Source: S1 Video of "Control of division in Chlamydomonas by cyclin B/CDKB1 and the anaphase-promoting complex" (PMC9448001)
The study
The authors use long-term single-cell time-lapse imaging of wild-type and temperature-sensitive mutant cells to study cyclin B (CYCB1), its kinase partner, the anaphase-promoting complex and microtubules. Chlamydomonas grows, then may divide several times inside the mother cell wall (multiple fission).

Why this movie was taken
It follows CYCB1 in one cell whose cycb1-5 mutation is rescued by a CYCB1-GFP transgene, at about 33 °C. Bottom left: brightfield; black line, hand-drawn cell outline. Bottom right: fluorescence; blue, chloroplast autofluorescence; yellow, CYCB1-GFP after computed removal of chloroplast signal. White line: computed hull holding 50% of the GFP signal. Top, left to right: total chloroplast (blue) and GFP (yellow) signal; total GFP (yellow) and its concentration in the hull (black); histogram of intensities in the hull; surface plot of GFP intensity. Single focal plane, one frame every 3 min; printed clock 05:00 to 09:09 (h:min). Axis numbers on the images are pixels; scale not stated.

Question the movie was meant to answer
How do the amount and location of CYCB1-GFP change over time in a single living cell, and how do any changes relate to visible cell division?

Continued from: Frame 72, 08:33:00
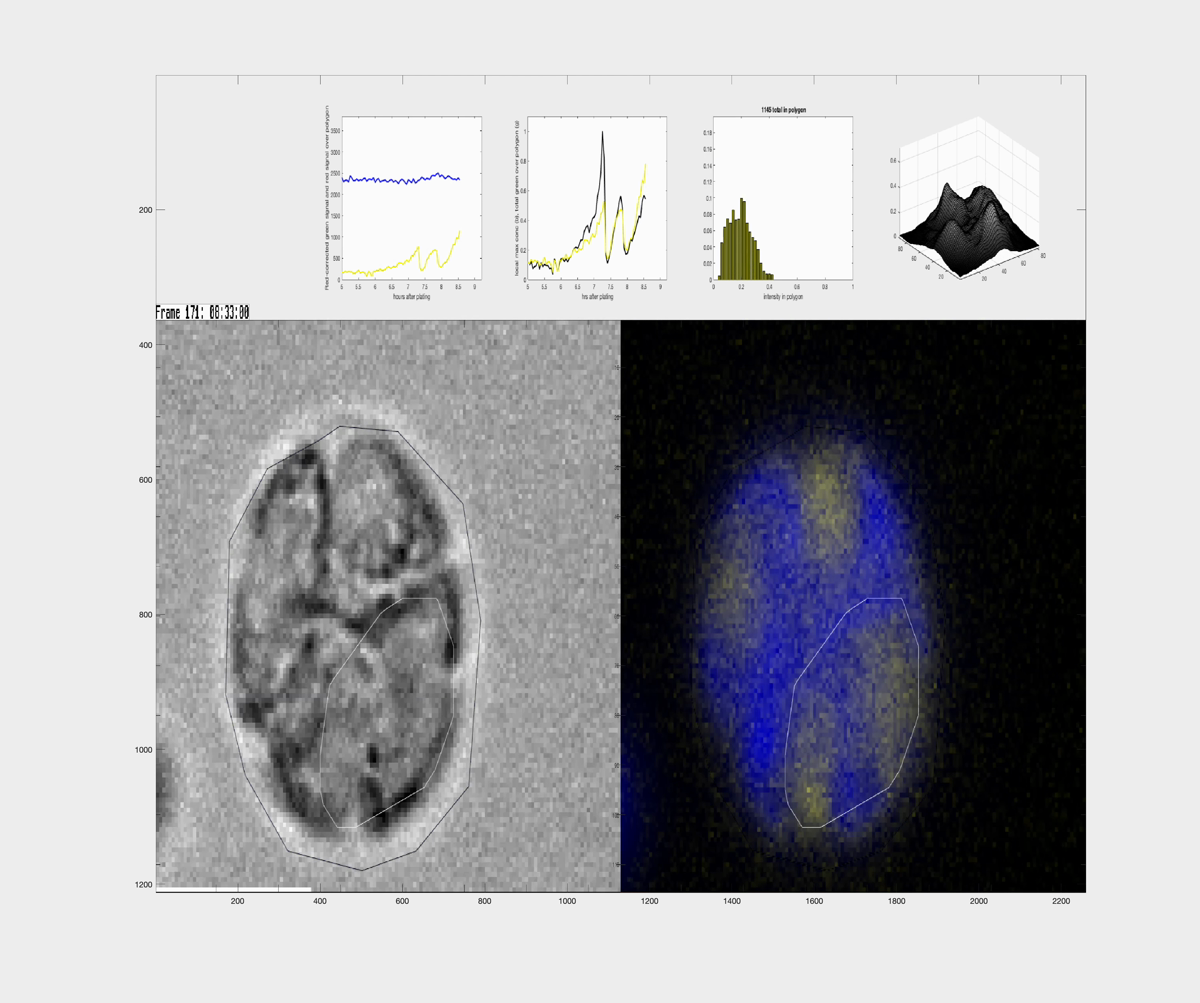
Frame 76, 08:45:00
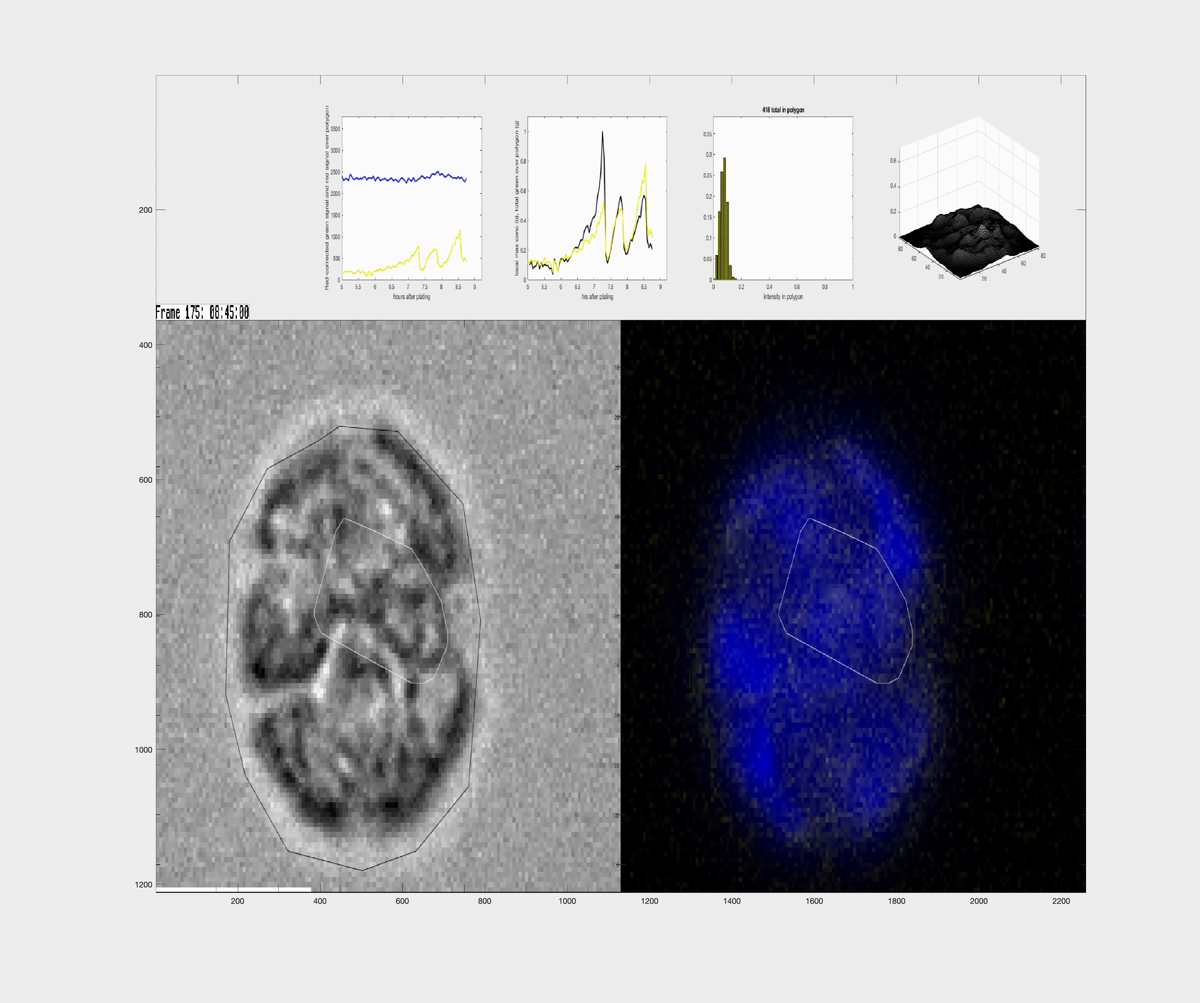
All four cells destroy their CYCB1 almost together and cleave, completing a third division round. Every pool has collapsed by 08:36, one time point after the 08:33 peak, while chloroplast autofluorescence stays nearly level, so anaphase-promoting-complex proteolysis again fits better than focus loss. Any stagger between the cells is therefore a few minutes at most. This peak came about 45 minutes after the second.

New notches cut into the flanks by 08:36, between the earlier clefts, and deepen by 08:39. The protoplasts become smaller and more numerous and shift against one another. Eight cells are expected, but overlap in one focal plane prevents counting them.

Total CYCB1-GFP settles at roughly 40% of its peak, above earlier troughs. With no peaks and a hull that wanders, this could be diffuse cyclin, early resynthesis or background. No sustained rise has followed in the 9 minutes since the collapse. At the same interval after the first collapse the next rise had only just begun, so a fourth round remains undecided.

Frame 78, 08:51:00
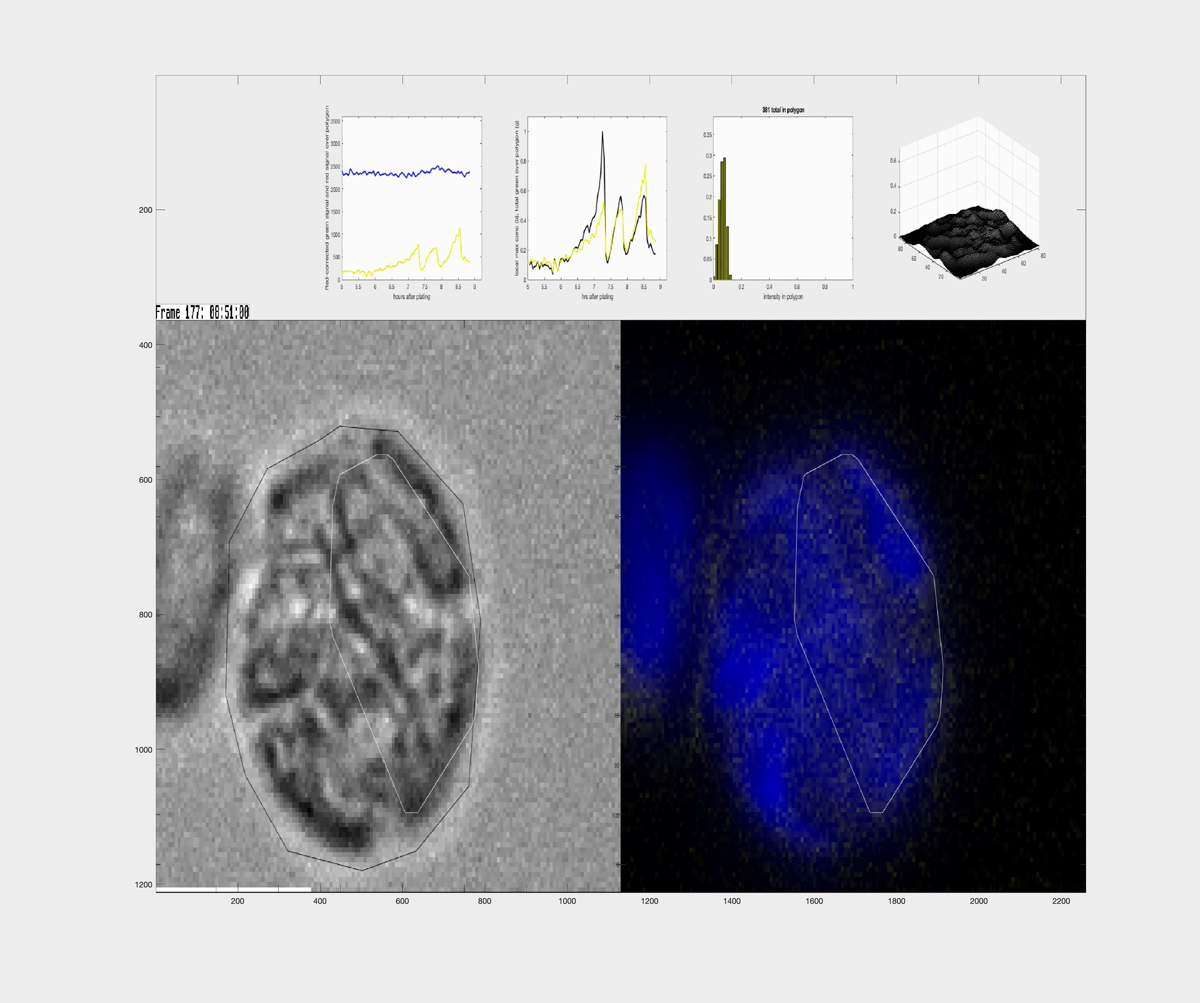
The daughters have probably stopped cycling, because CYCB1 has not returned since the third division. Total CYCB1-GFP and its hull concentration drift slightly lower while chloroplast autofluorescence stays level, and no pool forms over any protoplast. Fifteen minutes have now passed since the collapse at 08:36. After the first division a clear rise had appeared within that time, and total CYCB1 was also well above its trough about 20 minutes after the second. Early resynthesis is therefore a less likely reading of the residual signal than diffuse remnant cyclin or background. Either CYCB1 synthesis has ended or the anaphase-promoting complex has stayed active, as it does in G1 in other eukaryotes; the movie cannot separate these, and a slower fourth cycle remains possible.

The protoplasts keep repacking inside the mother wall: the central gap and one flank cleft narrow, and a long oblique boundary becomes clear by 08:51. No distinct new peripheral notches appear, so this looks like rearrangement of existing cells, although late cleavage in the interior could be hidden by overlap.

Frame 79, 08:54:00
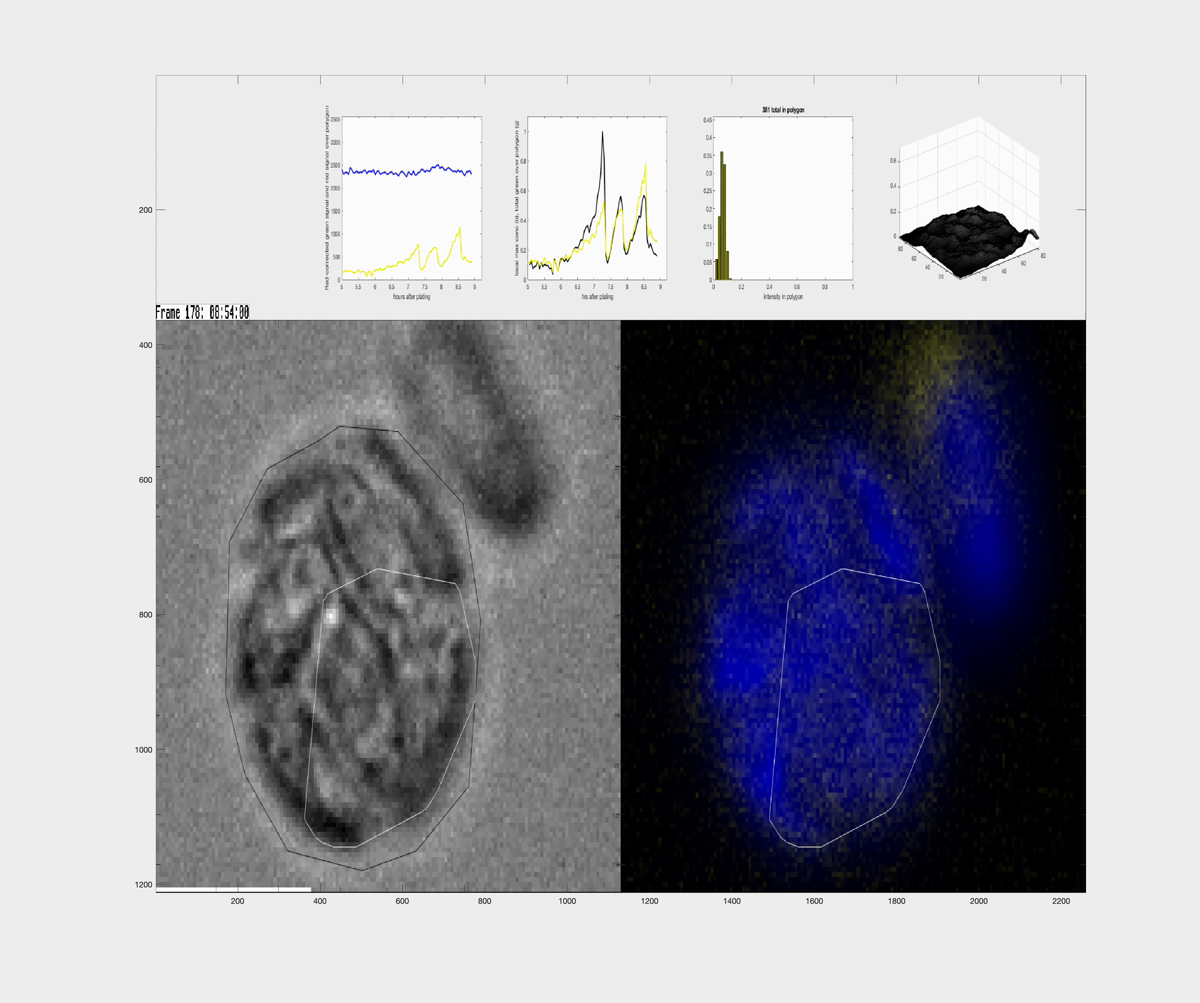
The daughters still show no return of CYCB1 18 minutes after the third collapse, so the cells look increasingly as if they have left the division programme. Total CYCB1-GFP and hull concentration stay near their post-division low while chloroplast autofluorescence is level, no peak rises from the surface plot over the cell, and intensities in the hull shift slightly lower. The hull jumps from the anterior flank to the basal half, so the residual signal has no stable nuclear location. A delayed fourth cycle is less likely, but not excluded.

The protoplasts continue to shift inside the mother wall: the long oblique boundary persists while the flank cleft and central gap narrow further, with no clear new furrow.

The diffuse GFP-channel patch beyond the anterior pole, probably also the source of the small bump at the surface plot's edge, lies with a newly arrived, out-of-focus neighbour, outside this cell's outline. It could be that cell's own CYCB1, but movement between exposures would also leave chloroplast signal uncorrected, so it says nothing about cyclin here.

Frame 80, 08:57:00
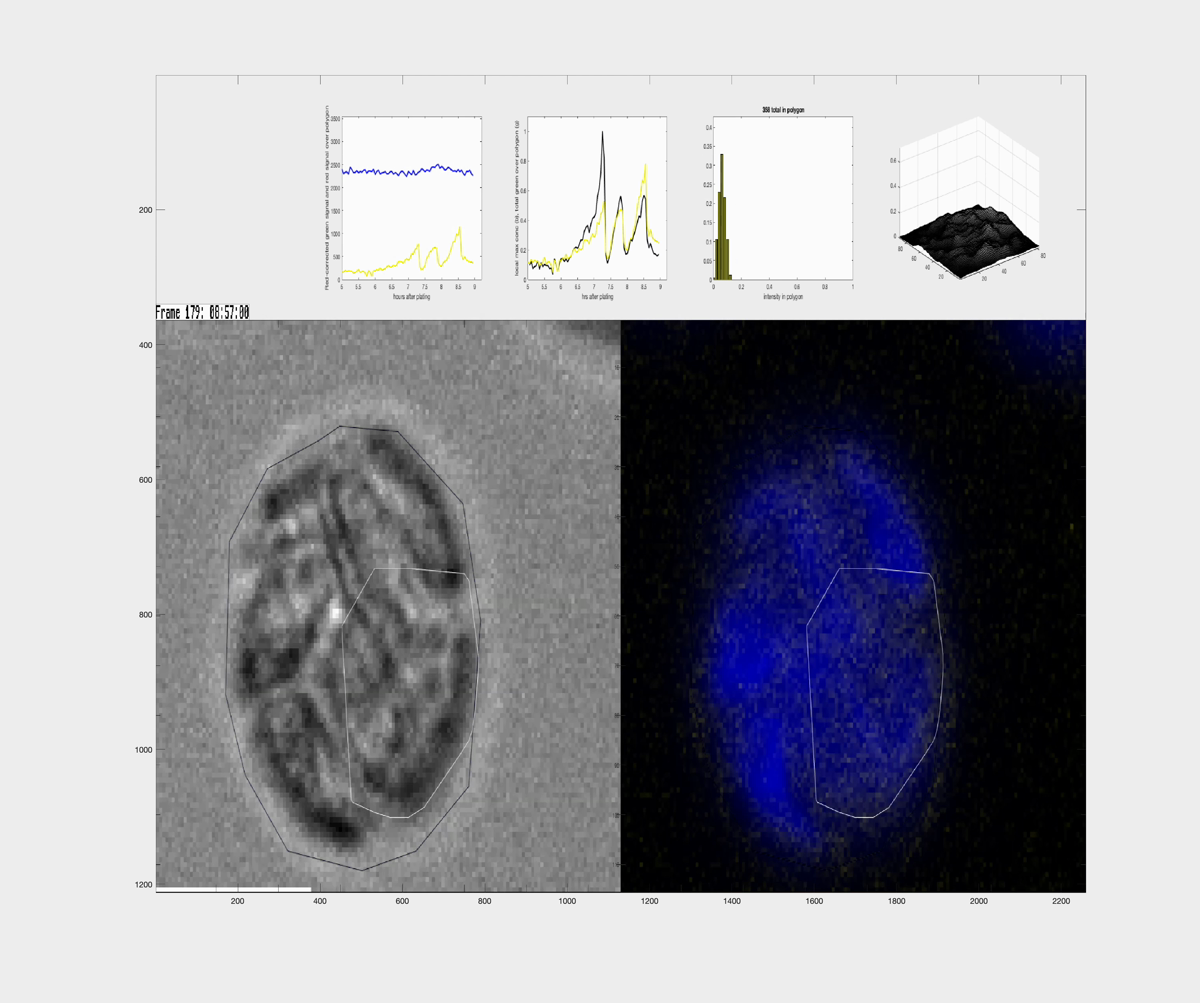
The daughters remain without a new CYCB1 rise 21 minutes after the third collapse, which strengthens the case that they have left the division programme. At the same interval after the second collapse, total CYCB1-GFP had already roughly doubled from its trough. Here it stays near its post-division low, with chloroplast autofluorescence almost level. Intensities in the hull extend only slightly higher, no larger a shift than earlier fluctuations, and no nuclear peak forms. The hull again covers the basal half and flank, but over diffuse signal where autofluorescence is weaker, so this is probably background rather than a cyclin pool.

The protoplasts become easier to tell apart: a cleft opens between the two basal cells, and paired boundaries sharpen toward the anterior. Continued separation or repacking is likely, though a small focus change could contribute; a new division round has no cyclin rise to support it.

The neighbour and its GFP-channel patch have left together, without affecting this cell's CYCB1 reading.

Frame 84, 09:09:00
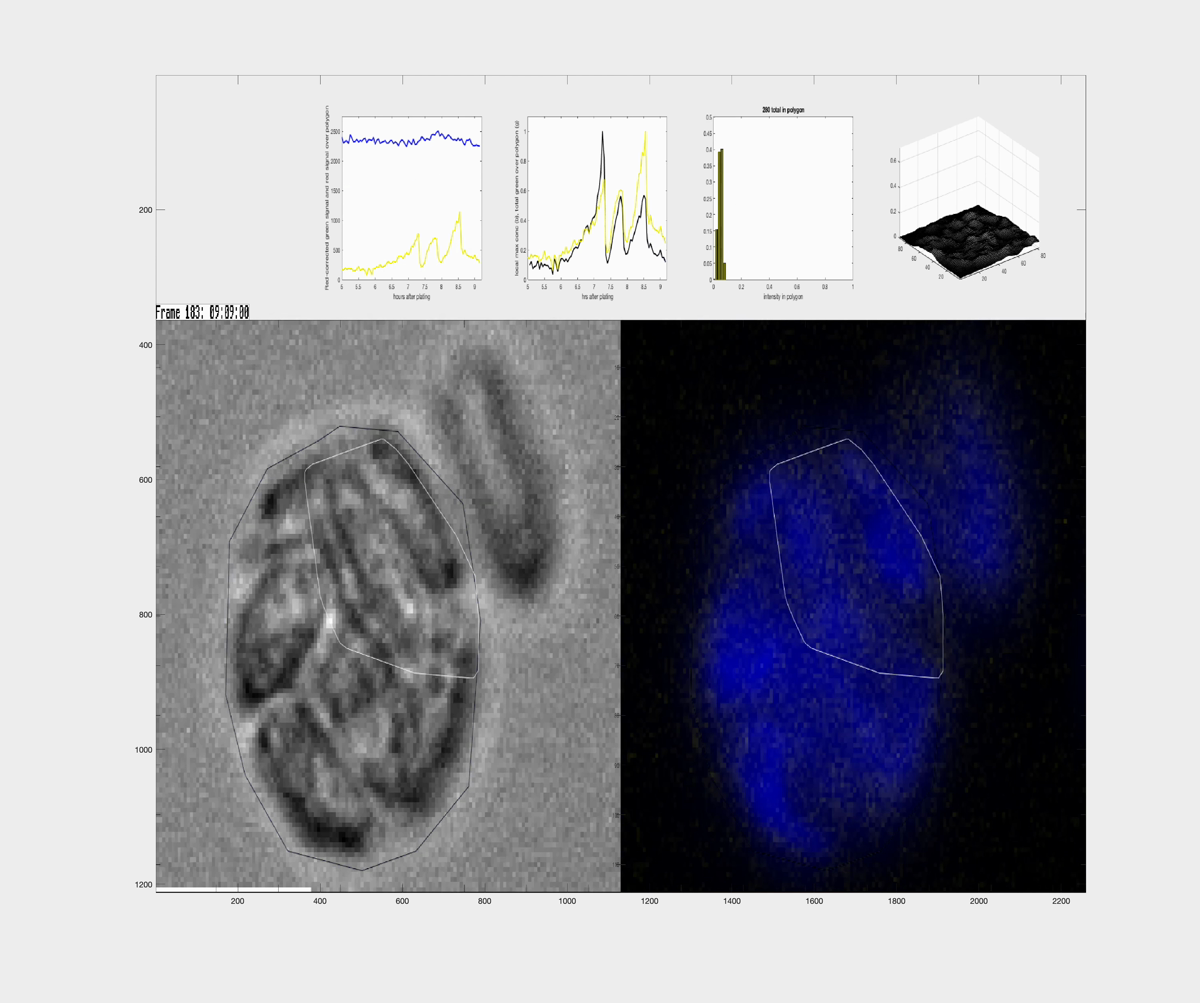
The daughters have most likely left the division programme after three rounds, because CYCB1 has stayed low for 33 minutes since the third collapse. An equal interval after the first collapse held a whole second cycle of accumulation and destruction. Here total CYCB1-GFP drifts down with nearly level autofluorescence, hull intensities narrow toward zero, and no nuclear pool forms as the hull keeps wandering. The total is still about one and a half times its 05:00 baseline, perhaps from diffuse cyclin or imperfect background correction. Ended synthesis and sustained anaphase-promoting-complex activity remain indistinguishable, and a much later round cannot be excluded.

The protoplasts now look more like separate cells: one on the flank becomes a smooth oval, a gap separates it from its basal neighbour, and elongated anterior cells show clearer boundaries. This suggests completed cleavage and maturation, although focus may contribute. Eight daughters are expected, but overlap still prevents a full count. They remain clustered, probably inside the mother wall, so hatching has not occurred.

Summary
A grown *Chlamydomonas* cell divides three times inside its mother wall, with each division coupled to a cycle of CYCB1 accumulation and loss. CYCB1-GFP stays near background from 05:00 to about 06:06. It then climbs and gathers, probably in and around the nucleus, to a compact peak at 07:15. At 07:18 the pool spreads while the total is at its maximum. By 07:21 it is nearly gone and a cleavage cleft is present. Two daughters reload within minutes, peak near 07:48, and lose the pools by 07:54 as new furrows appear. Four cells then build up to the highest total at 08:33; all pools collapse by 08:36 as flank notches form. CYCB1 does not return by 09:09, so the programme has probably ended, with eight daughters expected but not countable.

Steady chloroplast autofluorescence argues against focus loss as the cause of the falls. In a cdkb1-1 cell of the same study, filmed the same way, CYCB1-GFP climbs for nearly five hours without a lasting collapse or complete cleavage, so the falls are not a by-product of repeated imaging. In Chlamydomonas, the anaphase-promoting complex is needed for mitotic exit and to inactivate CYCB1–CDKB1 (PMC8895990). The falls fit this, but the movie does not show which activity removes CYCB1.

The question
The movie answers the amount clearly for this cell: CYCB1-GFP rises and collapses three times, with peaks at about 07:15–07:18, 07:48 and 08:33. Each fall coincides with visible cleavage to within a few minutes, at 07:21, 07:54 and 08:36. After the last, CYCB1 stays low through 09:09.

It answers location only partly. CYCB1 concentrates into one pool (07:12), then two (07:42), then four (08:30), in chloroplast-poor regions that are probably nuclear. There is no nuclear or spindle marker, the hull can span several cells, and one focal plane misses some pools. Three-minute sampling cannot order CYCB1 loss against furrow initiation, and coincidence does not prove that loss causes cleavage.

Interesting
1. The cells enter later divisions with less CYCB1 each. Total peaks are similar in rounds one and two and about 1.5-fold higher in round three, shared among one, two and four cells. Nuclei shrink in proportion to their cells during multiple fission (PMC4841777), so the mitotic requirement may scale with cell or nuclear size. Moderately sure. Test: measure CYCB1 per nucleus in three dimensions, with a nuclear marker, across mother cells of different sizes.

2. Four apparently separate protoplasts lose CYCB1 within about 3 minutes of each other. They may inherit a common timer, or remain connected through cytoplasm. Sure of the synchrony at this sampling, unsure of the cause. Test: image faster, photobleach a diffusible marker in one protoplast to detect exchange, and delay one nucleus locally.

3. CYCB1 spreads just before it is destroyed. The pool broadens at 07:18 and again in both daughters at 07:51, and most of the four pools broaden at 08:33, each time one time point before collapse and with the total still high. In the study's cells with a microtubule marker, CYCB1 spreads as the bipolar spindle assembles, and other nuclear proteins leak out for about 3 minutes at each mitosis (PMC8081180). CYCB1 may therefore follow the spindle, escape through open nuclear-envelope poles, or both. Fairly sure of the spreading in rounds one and two, less so in round three. Test: image CYCB1 with envelope and tubulin markers every few seconds, with and without anaphase-promoting complex activity.

